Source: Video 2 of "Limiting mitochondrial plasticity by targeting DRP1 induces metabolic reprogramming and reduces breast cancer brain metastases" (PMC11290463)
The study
The authors select latent brain-metastatic ("Lat") cells in mice from HER2+ human breast cancer lines, compare them with the parental ("Pa") cells, and study their fatty acid metabolism and mitochondria.

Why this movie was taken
It is part of a co-culture assay for fatty acid exchange between astrocytes and cancer cells. Mouse cortical astrocytes were loaded with the fluorescent fatty acid BODIPY-558/568-C12 (2 µM, overnight or 24 h) and washed three times. Unlabelled with BODIPY, the cancer cells were stained with a green cell tracker dye (the text also calls them GFP+), detached and added on top. Live spinning-disk confocal imaging, 37 °C, medium with 3% serum. Single panel: bright field (grey) shows the astrocytes; green, cancer cells; red, BODIPY-C12 (orange or yellow where it overlaps green). The cancer cells are most likely HCC1954 Lat; the supplement numbers its movies 1a to 1d, so Lat rather than Pa is inferred from file order. Frame interval, duration and scale are not stated.

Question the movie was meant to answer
Does the BODIPY-C12 signal in the cancer cells change during co-culture with loaded astrocytes, and if so when and where?

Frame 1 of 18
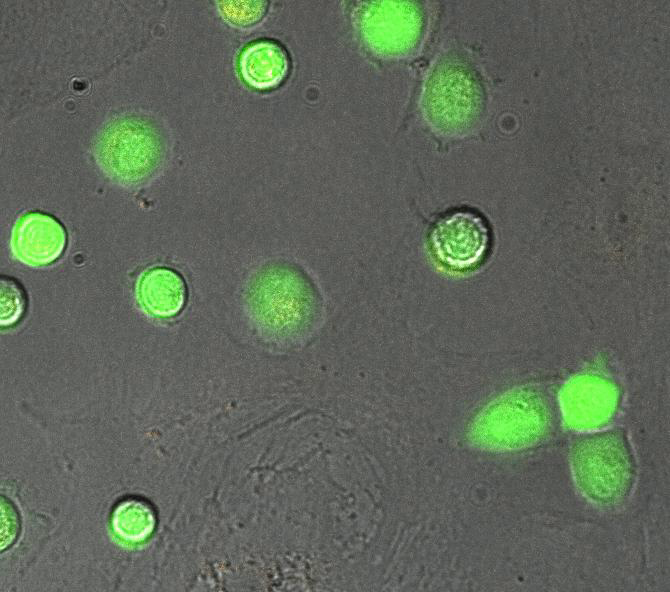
Two cell types share this dish: a bed of thin, flat mouse astrocytes and the human breast cancer cells dropped onto it. Astrocytes typically esterify incoming fatty acids into membrane lipids and lipid droplets, and can release them again by lipolysis and export, bound to carriers or in particles. Cancer cells can take up such lipid and store it, burn it in mitochondria or build membrane with it. Because only the astrocytes were given BODIPY-C12, its appearance inside tracker-labelled cells would report transfer, although residual free dye or shed debris could also deliver it.

The co-culture looks early. Several cancer cells are still round and refractile, barely attached, while others have begun to flatten, including an elongated cell beside two touching neighbours that has drawn out to a taper. The astrocytes show mainly as faint fibrous and granular texture, with sparse BODIPY specks in the granular region, probably lipid stores near a nucleus. Most cancer cells carry tracker with little evident BODIPY, but the spread cell mid-field and one at the upper edge already contain faint speckle. Uptake may therefore have started before filming, so the baseline is low rather than strictly zero; very bright tracker could also mask weak BODIPY.

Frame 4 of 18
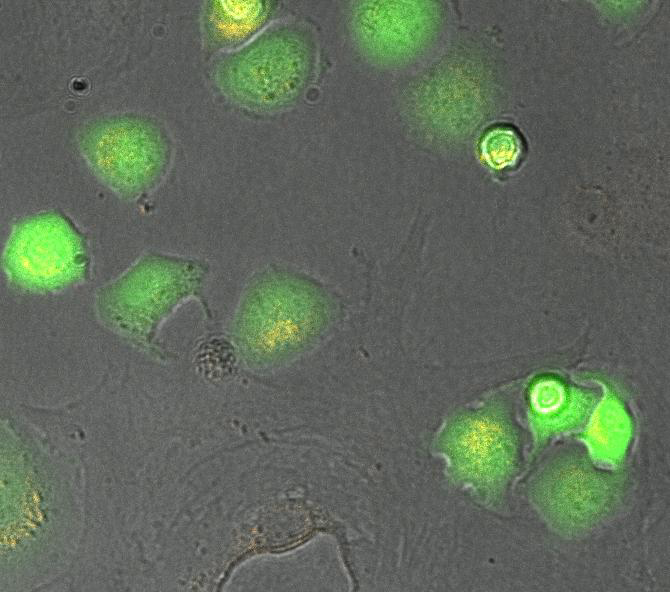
The cancer cells are attaching, spreading and gathering BODIPY-C12 into one side of the cytoplasm, the pattern expected if fatty acid is taken up and sorted into internal membranes or stores. The mid-field cell, already flattened at the start, goes from faint speckle to a compact patch that strengthens until frame 3 and then holds. Flattening dims the tracker and could unmask weak BODIPY, but would not by itself create such a local patch. It is probably near the nucleus, in ER/Golgi, lipid droplets or mitochondria, which this dye cannot distinguish. A cell near the upper left, almost free of BODIPY at the start, is now collecting a one-sided haze as well.

Uptake is uneven. At the upper edge a loaded flat cell carries a round, also loaded cell on top of it, so part of its brightness is overlap, while the neighbour of the mid-field cell that developed a concave margin shows almost none. A rounded cell that joined the cluster already carried BODIPY and gained more while spreading, so long adhesion at that site was unnecessary. The lower astrocyte's margin pulls back, probably by contraction, yet its BODIPY specks persist. No direct hand-over is visible; soluble or particle-borne transfer remains possible.

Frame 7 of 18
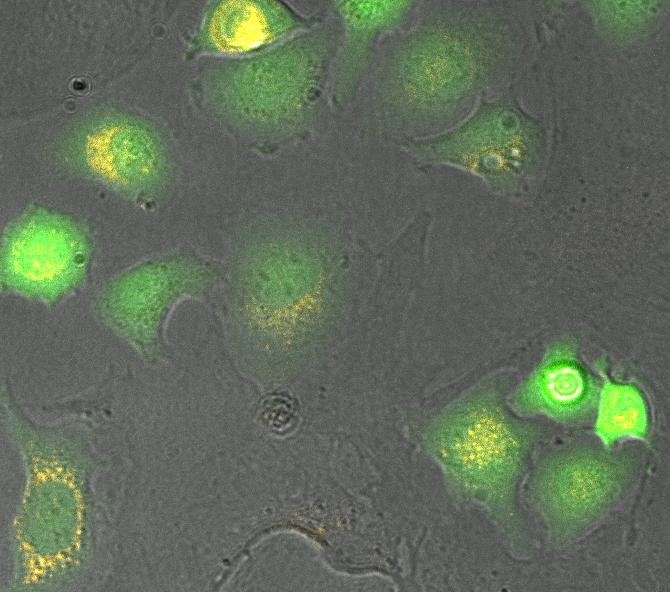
The cancer cells are now concentrating BODIPY-C12 around their nuclei, and in some it resolves into discrete dots, as expected if imported fatty acid is esterified and packed into lipid droplets, a fate shown for this dye in placental cytotrophoblasts (PMC4849650). Lysosomes or fragmented mitochondria could look similar, and focus softens at frame 6 and recovers at frame 7. The spread cell at the lower left, moving further into view, goes from an arc to a ring of coarse puncta around a clear nucleus. The upper-left cell builds a bright crescent against its nucleus and about doubles its signal between the equally sharp frames 5 and 7. The left cell of the cluster turns from diffuse haze to beads, while the mid-field cell's patch spreads into its own, fainter crescent without clearly brightening.

Loading stays unequal: the concave cell remains nearly empty despite being flat, so spreading alone does not explain the signal. A late arrival that was still round at frame 4 is flat by frame 5, with clear vacuoles and BODIPY beside them. A round cell carrying BODIPY appears beside the cluster and is gone one frame later, so firm attachment here was not required; it may have loaded from the medium or during earlier contact. The retracting astrocyte keeps its specks as its perinuclear region slides along the gap edge, with no obvious depletion.

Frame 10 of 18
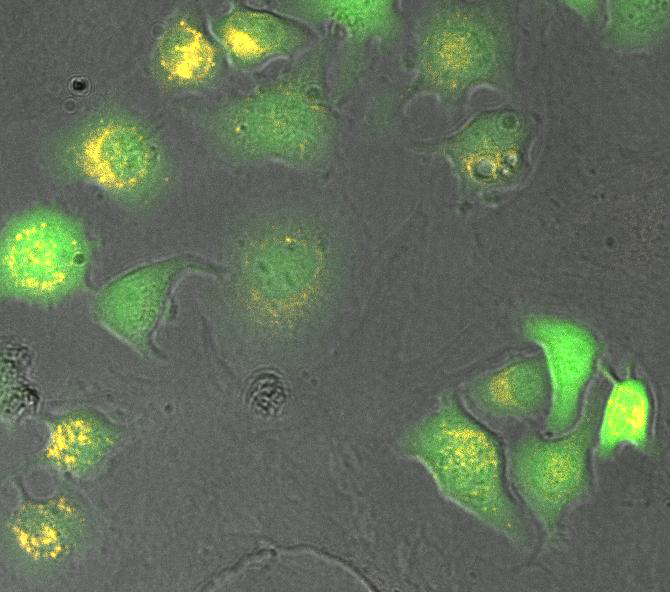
The cancer cells keep cycling while they hold the fatty acid, and division now shares it out. The lower-left cell with the perinuclear ring of puncta rounds up, appears as two touching round cells, then as two re-spreading cells that both carry coarse puncta. This is best read as mitosis, with stored lipid inherited by both daughters, so some BODIPY-positive cells need not have loaded independently. The upper-edge cell also gives way to two loaded cells, but this is more likely a loaded round cell sliding off a flat partner: the round body had lain there since frame 4, whereas the dividing cell is a single sphere in only one frame.

In the cluster, the round cell perched on a flat one settles beside it. The newcomer is probably the small, tracker-poor cell with a BODIPY crescent, because the perched cell already showed some BODIPY. The tracker-rich cell, almost free of BODIPY, is then the flat cell that was attached from the start and never showed any. The bright cell at the left edge sorts its haze into puncta, consistent with continued droplet packing, and the concave cell stays nearly empty. The lower astrocyte's speckled perinuclear region slides along the gap edge and leaves view by frame 9, so displacement, not lipid depletion, probably explains the lost specks. A shrunken, blebbed body carrying tracker at the left edge is probably a dying cancer cell.

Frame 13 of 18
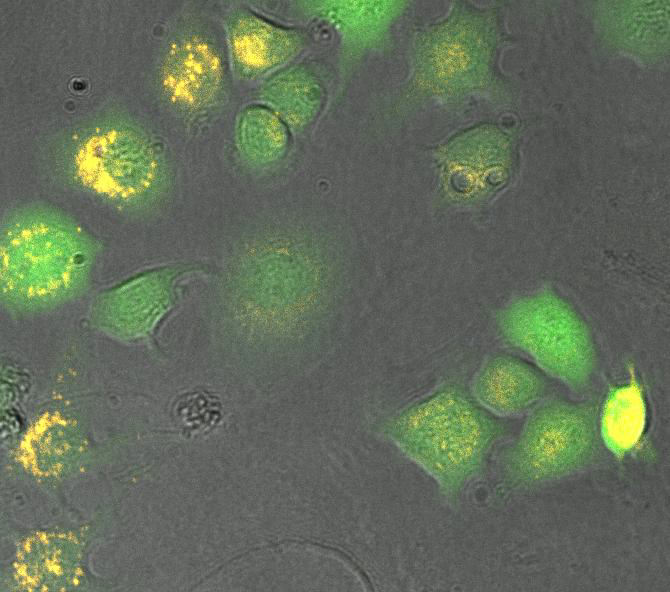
Another cancer cell divides, this time starting with little stored fatty acid. The broad, sparsely speckled cell below the loaded upper pair is flat, then a refractile sphere, then two touching cells of similar size and tracker level. This sequence is much clearer than the upper-edge separation, and both daughters show only weak BODIPY-C12. Heavy loading is therefore not needed to divide here, and division passes on whatever the mother holds.

Loaded cells meanwhile build up their stores. The upper-left cell's crescent and the left cell of the upper pair show more separate dots, as expected if lipid is packed into droplets, though lysosomes remain possible. The earlier lower-left sisters move apart and scatter their puncta outward, some into thin extensions. Together they now hold about twice the BODIPY their mother showed at frame 7, so inheritance alone does not account for it, although part of the mother may have lain out of view.

The compact cell beside the cluster gains BODIPY until it nearly fills the cell. Its area changes little while the signal about doubles, so uptake is more likely than shrinkage; thickening could still contribute. Its tracker-rich neighbour broadens yet stays nearly empty, like the concave cell, so contact and spreading alone do not set loading.

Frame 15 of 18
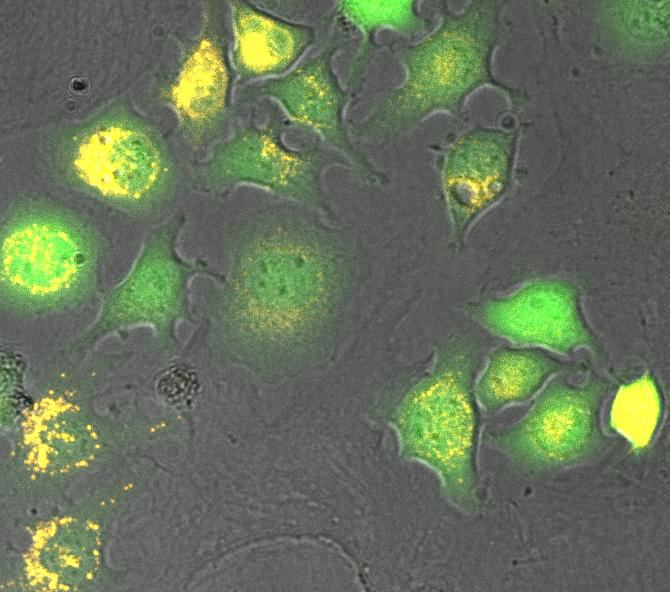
The two newest daughters re-enter interphase and gather BODIPY-C12 beside their nuclei. They go from touching spheres to flat, separated cells with long protrusions, and each daughter's weak speckle becomes a distinct cluster of puncta. By frame 15 the pair holds roughly three times what the flat mother showed at frame 11, so regrouping of inherited lipid, probably by microtubule transport, is not enough on its own and continued uptake is likely. The earlier lower-left sisters also keep gaining, and carry rows of puncta in thin processes, consistent with transport.

Fatty acid keeps accumulating in cells that already hold it. The upper-left cell's dots crowd into a nearly continuous mass, the upper pair fills in around its nuclei, and the cluster's left cell becomes more beaded. Focus sharpens after frame 13 and exaggerates this step, but the upper-left cell also exceeds its level at the sharp frame 11, while the concave cell gains almost nothing. The vacuolated cell's BODIPY collects around and between its clear vacuoles, so these are not labelled lipid stores.

The compact cell brightens to saturation without shrinking, which argues against simple concentration, though thickening remains possible. The concave and tracker-rich cells spread and change shape yet stay nearly empty, so the difference between cells persists.

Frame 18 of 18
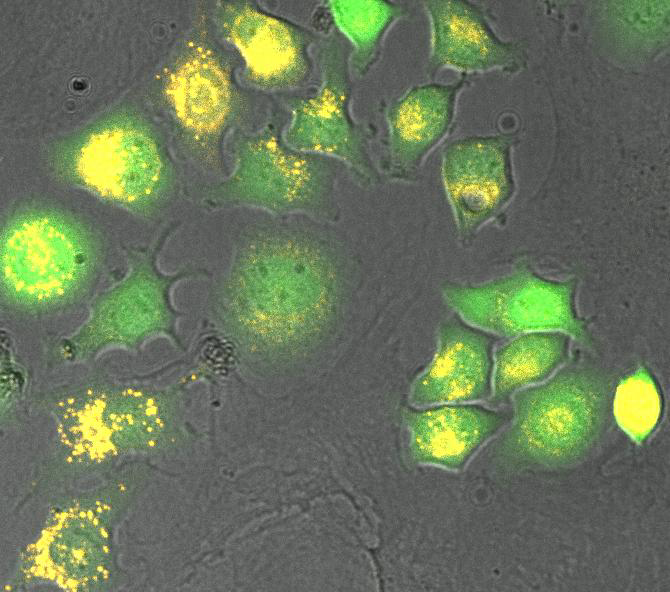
Two more cancer cells divide and pass their BODIPY-C12 to both daughters. The cluster's beaded left cell rounds into a sphere, becomes two touching cells and re-spreads as a pair; the large, weakly speckled cell near the upper edge goes from flat to two spheres to two flat cells. In the first, puncta blur during rounding, then regroup beside each daughter's nucleus. Each pair ends with roughly twice its mother's signal, so dispersal and regrouping do not obviously account for all of it and uptake probably continues, though rounding and cell thickness make the comparison rough. If mitosis takes about an hour, as in many human lines, frames are probably tens of minutes or more apart.

The earlier lower-left sisters hold more and brighter dots, but separate dots do not get measurably wider, so their stores grow mainly by number and brightness at this resolution. The upper-left crescent cell and the bright left-edge cell no longer rise, a plateau that display saturation may partly create in the first. The tracker-rich cell gains a few specks beside its nucleus, so it is a slow loader rather than a non-loader; the concave cell remains nearly empty.

Overall, BODIPY-C12 accumulates from early on and mainly perinuclearly, but very unequally. Astrocyte origin follows from the labelling design; no hand-over is seen.

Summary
Astrocytes loaded with BODIPY-C12 probably supply fatty acid to human breast cancer cells, which import it and appear to store much of it as droplets. At frame 1 many cancer cells are still round, and most show little or no BODIPY beyond faint speckle in a few. By frame 4 they are spreading and some collect signal on one side of the cytoplasm. By frame 7 it forms perinuclear crescents, rings and dots, consistent with esterification into lipid droplets, although ER, mitochondria and lysosomes are not excluded.

Division then spreads the stores. A heavily loaded lower-left cell has become two loaded daughters by frame 10, a weakly loaded cell divides around frame 13, and two more divide between frames 15 and 18. Daughter pairs come to hold more BODIPY than their mothers showed, so uptake probably continues after division. Puncta become more numerous, brighter or more crowded in many cells through frame 18, while a few cells stay nearly empty. The astrocytes are faint; the few specks of one of them slide along the edge of a gap and are out of view by frame 9. No frame interval is given, so timing is by frame only.

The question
Partly answered. BODIPY-C12 does increase in the cancer cells: it is clear in about 3% of their area at frame 1, 10% at frame 4, 17% at frame 7 and 34% at frame 18. It is locally enriched by frame 4 and perinuclear and punctate by frame 7. Focus softens at frames 2, 6, 9, 12 and 13, but the trend holds across the sharp frames. The rise is very uneven. The concave cell stays nearly empty, which argues against a general brightening of the images, and the mid-field cell changes little after its early gain.

Astrocyte origin rests on the labelling design. No hand-over is seen, and residual dye, debris, spreading, focus and inheritance at division could each affect the signal. The movie has no unloaded-astrocyte or conditioned-medium control and no Pa cells. A companion co-culture video, probably Pa, ends with clear BODIPY in only about 13% of cancer-cell area, but display settings are not stated. The movie cannot give the route, the metabolic fate or a Lat-specific effect.

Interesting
1. Neighbouring cancer cells load very differently. The concave cell is nearly empty from frame 2 to 18, close to heavily loaded cells, and the tracker-rich cluster cell, probably attached since frame 1, gains clear specks only near the end. This could reflect differences in fatty acid import, storage or oxidation. I am confident of the difference, not its cause. Test: track single cells, then stain for CD36, FATPs and DGAT, with inhibitors.

2. Daughters inherit puncta and then go on loading. The lower-left sisters have roughly four times their mother's visible signal by frame 18, although she may have been partly out of view, and their dots become more numerous and brighter without measurably widening. Division could pass on a fuel reserve that each daughter keeps filling. Inheritance is fairly secure; the size of the gain is less so because of focus and saturation. Test: z-stacks with a droplet marker such as PLIN2, measuring total BODIPY before and after mitosis, with and without dye washout.

3. One late-arriving cell keeps clear vacuoles bordered by BODIPY (frames 5 to 18), with one large vacuole remaining at the end. These might be macropinosomes or swollen endolysosomes, suggesting fluid-phase lipid uptake or stress. This is one cell and speculative. Test: fluorescent dextran, LAMP1 staining and EIPA.

